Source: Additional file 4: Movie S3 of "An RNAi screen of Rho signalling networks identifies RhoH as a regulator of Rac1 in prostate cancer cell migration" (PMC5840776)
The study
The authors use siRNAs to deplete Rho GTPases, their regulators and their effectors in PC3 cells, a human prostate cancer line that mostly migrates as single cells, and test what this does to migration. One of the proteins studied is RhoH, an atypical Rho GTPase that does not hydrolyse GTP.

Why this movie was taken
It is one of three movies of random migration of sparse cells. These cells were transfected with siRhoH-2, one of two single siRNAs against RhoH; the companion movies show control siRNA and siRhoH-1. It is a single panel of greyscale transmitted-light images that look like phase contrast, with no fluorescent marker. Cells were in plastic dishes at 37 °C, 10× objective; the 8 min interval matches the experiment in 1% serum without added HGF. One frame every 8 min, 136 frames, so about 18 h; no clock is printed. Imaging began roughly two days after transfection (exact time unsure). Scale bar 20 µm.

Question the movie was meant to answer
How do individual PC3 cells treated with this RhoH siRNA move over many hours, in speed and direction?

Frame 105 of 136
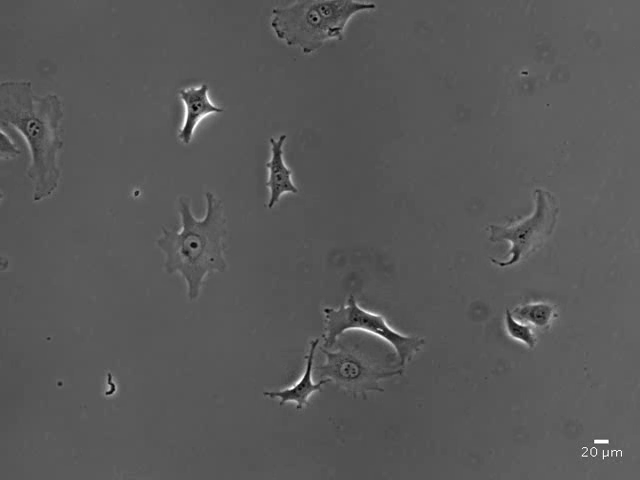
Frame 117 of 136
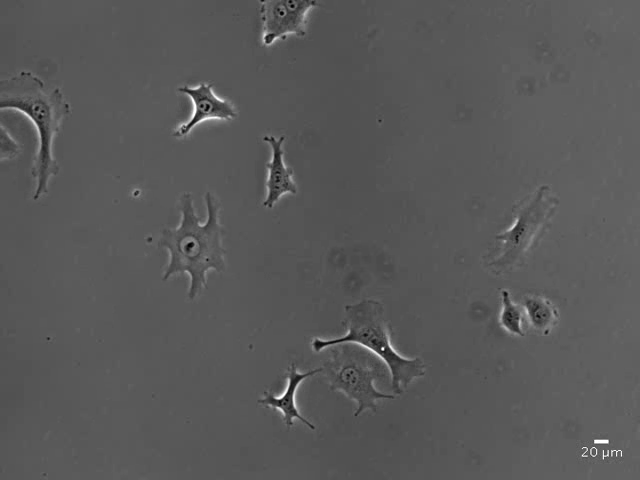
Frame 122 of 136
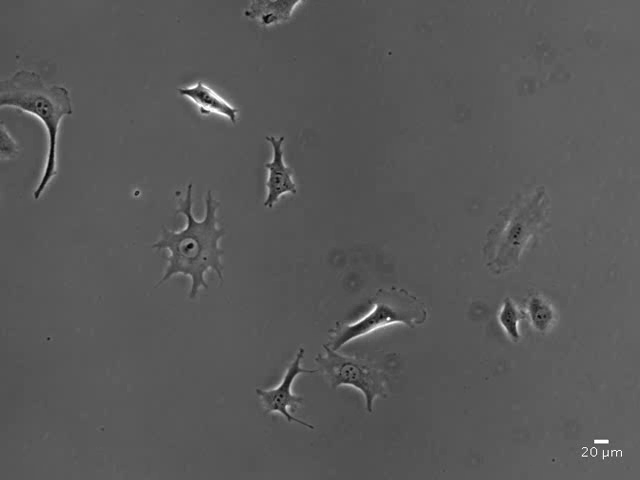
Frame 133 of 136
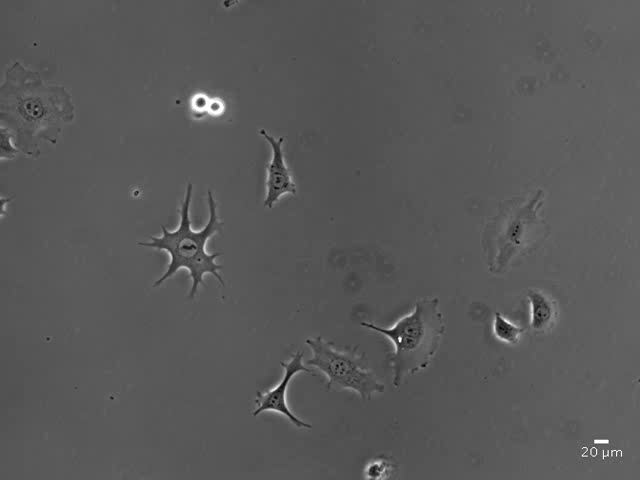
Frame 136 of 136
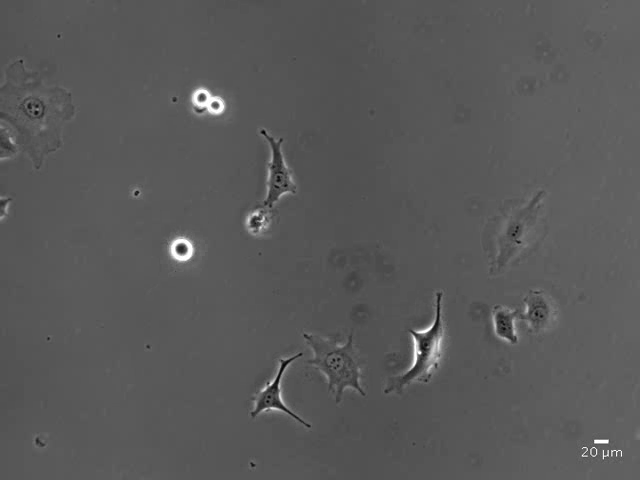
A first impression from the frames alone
A metaphase-plate-like bar forms while the cell is still fully spread, and rounding comes late and abruptly. The single dark nuclear body is mostly compact up to about frame 105, becomes irregular from about frame 109, and is a transverse bar almost spanning the clear oval by frames 132-133. The cell still has about eight anchored arms then, and is a smooth sphere by frame 136. In most adherent cells, rounding starts around nuclear envelope breakdown and is largely complete by metaphase. If the bar is a chromosome plate, adhesion release and cortical rounding lagged behind chromosome alignment in this cell. The clear oval could be the organelle-free spindle region rather than an intact nucleus. The other dividing cells were not seen to do this. Any link to RhoH is a guess. A reshaped nucleolus is the main alternative.

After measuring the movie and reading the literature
Dark bar before division is probably a nucleolus
In one of four cells seen entering division, a dark bar crosses the nucleus shortly before the flat cell rounds up; it grows continuously out of the nucleolus inside a nuclear outline that stays complete, so a stretched nucleolus is more likely than aligned chromosomes, although no DNA marker is present to settle it.

The decisive test, a DNA or nuclear-envelope marker, does not exist for this movie. What follows weighs likelihoods in one cell.

The cell is flat, with a large nucleus and one prominent nucleolus. For 103 frames this body stays nearly round (aspect ratio at most 1.27). From about frame 112 it joins a smaller dark body beside it, is compact again by 128, then lengthens from 8.8 to 15 px by 132 and lies as a thin wavy bar across the clear oval until 134. The cell keeps its arms until 134 and is nearly spherical at 135. The first reader saw this correctly.

Was it a metaphase plate, with rounding late? Three results weigh against that. The bar is continuous with the nucleolus, and no frame shows scattered chromosomes. It gains only 11-19% in darkness while lengthening about 70%, at three different cuts. The outline of the oval is complete in 9 of 9 frames from 126 to 134, with a step of 21-37 grey levels against 5-12 in cytoplasm.

Some results point the other way. The bar looks much like a plate. Darkness rises slightly at 132 and drops at 134, and was higher in 112-120 when the second body was included. The outline is weakest at 131. None of the three other dividing cells forms a bar. A spindle zone free of organelles could also have an edge. I therefore hold the nucleolus reading at about 72%, a true plate at 18% and a mixture at 9%.

The claim of unusual timing is weaker. All 4 of 4 cells entering division round within about one frame from an attached shape; flat cell B goes from 7405 to 1984 px2. The 3 that can be followed show cleavage eight frames later; the focal cell's division lies beyond the movie. If the bar is nucleolar, rounding is ordinary.

In HeLa, rounding begins about 6 min before envelope breakdown and takes about 14 min (PMC3763371), less than two frames here. Visible nucleolar change comes in late prophase/prometaphase (PMC8823707).

The source paper reports more binucleated cells and speculates that spreading hinders rounding; Figs 5-7 do not show this event. The companion movies cannot test it: control nuclei are unresolved, and no siRhoH-1 division was found.

Verdict: a real bar in 1 of 4 dividing cells, probably a stretched nucleolus. Its cause is untested and nothing here links it to RhoH.

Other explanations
1. True metaphase plate in a still-spread cell, with rounding lagging alignment: about 18%. For: shape, position and fast lengthening at 129-132; small rise in darkness at 132; slightly weaker outline at 131. Against: smooth continuity with the nucleolus, no scattered-chromosome stage, complete outline in 9 of 9 frames. The movie ends one frame after full rounding, so time to anaphase cannot test it.
2. Mixed: prophase chromatin condensed on the nucleolus inside an intact envelope: about 9%. Phase contrast cannot separate it; it also makes rounding ordinary.
3. Focus, compression or display artefact: about 1%. The bar lasts at least 4 frames, nearby structures stay sharp, no frame is duplicated.
4. RhoH loss as the cause (a separate question from identity): untested; 1 cell, 1 siRNA, no readable control nuclei, no rescue.

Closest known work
Nearest: PMC3763371 (opened). In HeLa, rounding lasts 13.6 min and begins about 6 min before envelope breakdown. Same: arms retract and rounding is quick. Differs: 2-min sampling and markers; here one 8-min step hides the order.
PMC8823707 (opened): visible nucleolar changes come in late prophase/prometaphase. Same: a nucleolus can stay visible and then change shape close to breakdown. Differs: chicken DT40 cells; no bar in the passages read.
PMC9106588 (opened): preventing focal-adhesion disassembly blocks mitotic rounding; relevant only if rounding were delayed.
PMC6879204 (abstract only): human nucleoli move and coalesce like droplets.
PMC5778756 (abstract only): studies human mitotic cells that stay flat.
No paper on RhoH and mitotic rounding was found. What is left as new: only the bar shape of the dark body, in one cell.

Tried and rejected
First dark-body segmentation wandered onto other structures; replaced by a check and checked at three cuts, where the lowest cut merges neighbours at 111-114. First outline fit locked onto the dark body; the second failed at 131 and in cell B at 55-56; the constrained fit works in all focal frames 126-134 but was not repeated on B. Control events came from an automatic bright-sphere search; several are migrating cells that briefly rounded, so no control division count is given. Seven of ten searches were used plus one for PC3; none found bar-shaped nucleoli before division.

